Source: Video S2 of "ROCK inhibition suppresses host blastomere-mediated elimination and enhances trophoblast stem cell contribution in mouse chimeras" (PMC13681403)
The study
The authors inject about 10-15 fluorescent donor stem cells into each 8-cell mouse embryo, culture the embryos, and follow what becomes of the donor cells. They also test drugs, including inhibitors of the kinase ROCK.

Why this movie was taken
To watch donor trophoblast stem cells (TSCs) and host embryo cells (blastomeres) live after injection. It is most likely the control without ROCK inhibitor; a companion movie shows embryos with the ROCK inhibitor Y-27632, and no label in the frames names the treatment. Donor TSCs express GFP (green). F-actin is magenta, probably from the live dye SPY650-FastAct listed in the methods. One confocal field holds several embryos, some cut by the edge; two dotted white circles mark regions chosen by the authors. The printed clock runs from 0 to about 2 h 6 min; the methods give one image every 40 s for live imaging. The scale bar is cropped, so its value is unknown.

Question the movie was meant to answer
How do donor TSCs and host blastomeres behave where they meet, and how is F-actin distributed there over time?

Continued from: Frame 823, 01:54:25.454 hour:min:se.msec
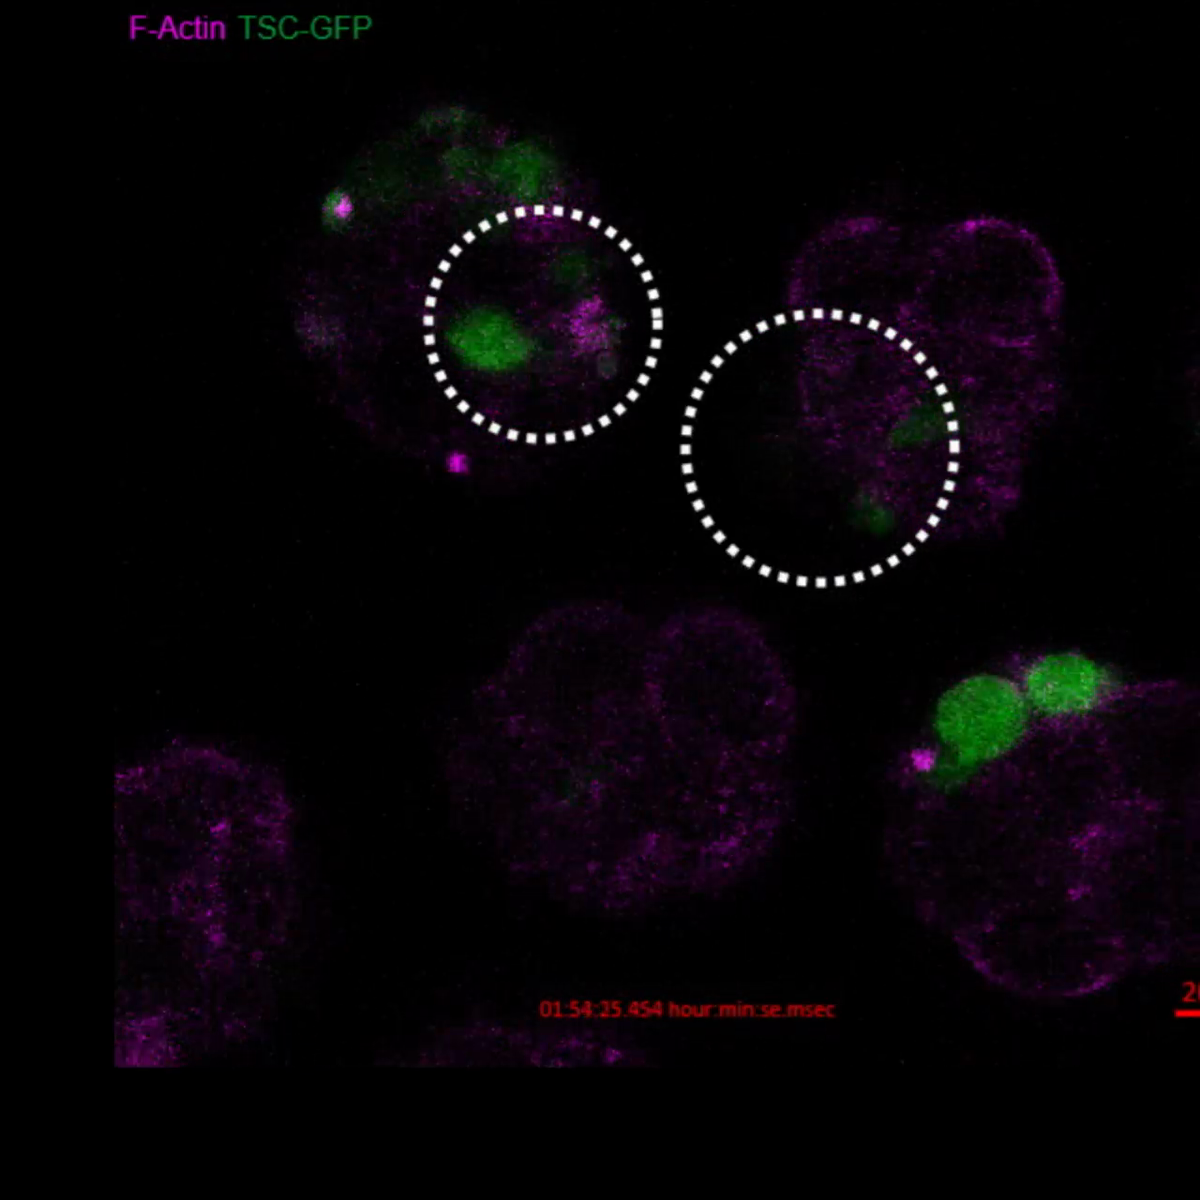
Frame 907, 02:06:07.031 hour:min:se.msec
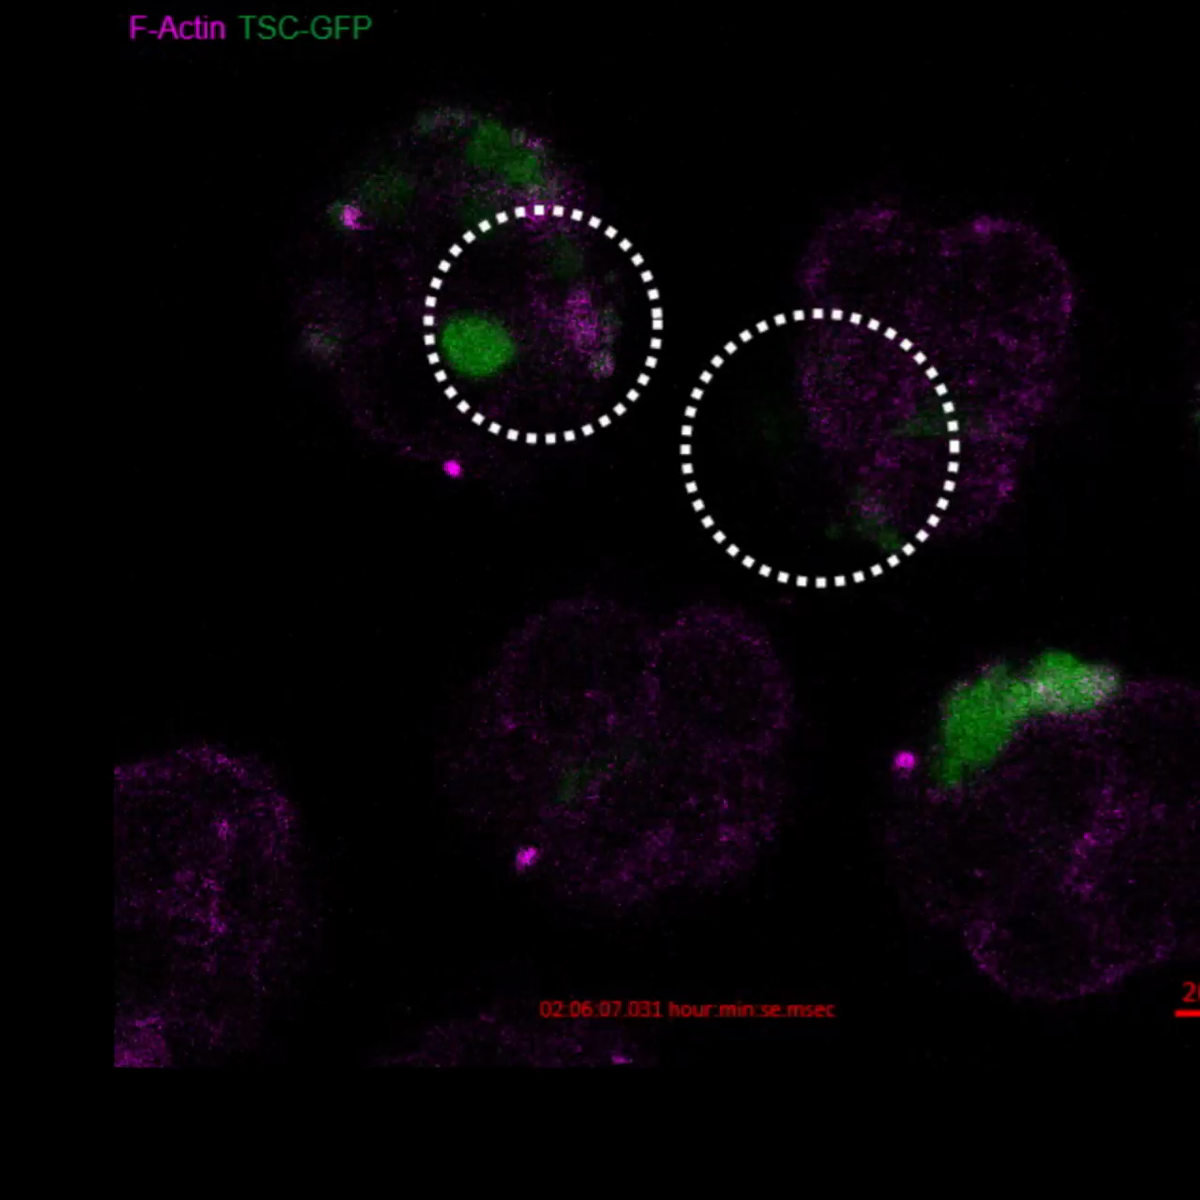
In the first circled region, the GFP-bright TSC is now a smooth oval well inside the host outline, with host signal on every side and about a fifth less F-actin within it than around it. Over roughly 32 min it has moved inward by nearly its own diameter and has not come back. This best fits a donor taken into a blastomere or sealed in a cleft, although no host membrane or F-actin cup is seen to enclose it. Beside it, the donor with the F-actin focus has broken its GFP into several small round bodies, as a dying cell would, while diffuse F-actin lasts past 126 min.

Beside the second embryo, the GFP wedge stays between blastomeres and sends a thin extension inward near 2:01 to 2:04. The low donor becomes ragged with small satellites, perhaps by blebbing or fragmentation.

On the lower right embryo, the outer TSC gains an F-actin-rich, weakly GFP-positive end by 1:57:46 and appears stretched along the host by 2:00:16. After 2:01:56 the inner TSC loses its round outline, and by 2:06:07 the two form an irregular, continuous band. TSC-TSC adhesion with local cortical remodelling would do this, but similar bands have proved temporary. The compact F-actin spot stays intact as the inner TSC draws away, favouring a separate fragment or polar body over a bleb. Most hosts remain lobed.

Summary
Injected TSCs may adhere to and join the host embryo, stay outside, die, or be taken into host cells. Over 126 min, surface donors mostly remodelled among themselves, while two changed position relative to host blastomeres. In the first region the TSC chain came apart by 6:41. One of its donors carried an F-actin focus all movie, spreading about threefold by 50 min as its GFP became patchy, and ended as small GFP bodies. Its GFP-bright neighbour sent a tongue inward at about 1:36, then became a rounded body nearly one diameter deeper within the host outline by 2:06:07.

In the second circled embryo, a GFP-positive donor became visible between blastomeres from about 50 min and stayed there as a wedge, while small round donors outside approached, separated, met again at 1:25–1:34 and left the plane. On the lower right embryo, TSCs formed a smooth band at 27:33, rounded up around an F-actin-rich wedge by 57:37, and formed an irregular band at 2:06:07.

The surface reversals suggest cortical tension competing with TSC-TSC adhesion, although embryo turning and focal movement contribute. Most hosts stayed lobed.

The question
The movie answers this partly. Most donors stay at the host surface, reshape and regroup (27:33, 57:37, 1:26:51), but one donor probably becomes enclosed (1:36 to 2:06:07) and another sits in a host cleft for over an hour. Strong F-actin sits in compact patches on donors, at their free surfaces and between TSCs. Host cortex under donors stays thin, and no bright cup is resolved around either deep donor. Host F-actin signal falls by about half, probably partly by bleaching, so late faint cups could be missed.

One plane cannot separate entry into a blastomere from enclosure between blastomeres. The companion inhibitor movie shows large GFP masses held between blastomeres, but different starting positions prevent a direct test of ROCK here. ROCK could act in either partner: in entosis of other cells it is needed in the cell that enters [PMC11059358].

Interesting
1. The GFP-bright donor in the first region advances as a tongue, trails a tail and then rounds up (1:36, 1:50, 2:06:07). In a companion movie a GFP donor passes through a narrow neck and rounds up inside a blastomere in a similar way. Confidence in internalization is moderate, and host phagocytosis and entosis remain undistinguished. Z-stacks with a host membrane label, and ROCK inhibition in only the donor or only the host, would separate them.

2. The wedge between blastomeres has about a third less F-actin than the host around it, and a GFP strand joined it to a surface donor at 1:25–1:27. Donors may therefore reach a cleft while still attached to others outside. Confidence that it lies in the cleft is fairly good, but whether it moved in or turned into view is unknown. Three-dimensional tracking would tell.

3. F-actin-rich donor regions are often GFP-poor (the first focus; the lower right wedge at 57:37 and 1:26:51). They could be dying cells, contractile cortex, host protrusions or a polar body. The fragmenting GFP around the first focus favours death there, with moderate confidence. Caspase dyes and separate host and donor actin labels would decide.

4. The lower left embryo loses its side notch between about 33 and 57 min. This may be compaction, but rotation is equally possible; contact angles in three dimensions would test it.

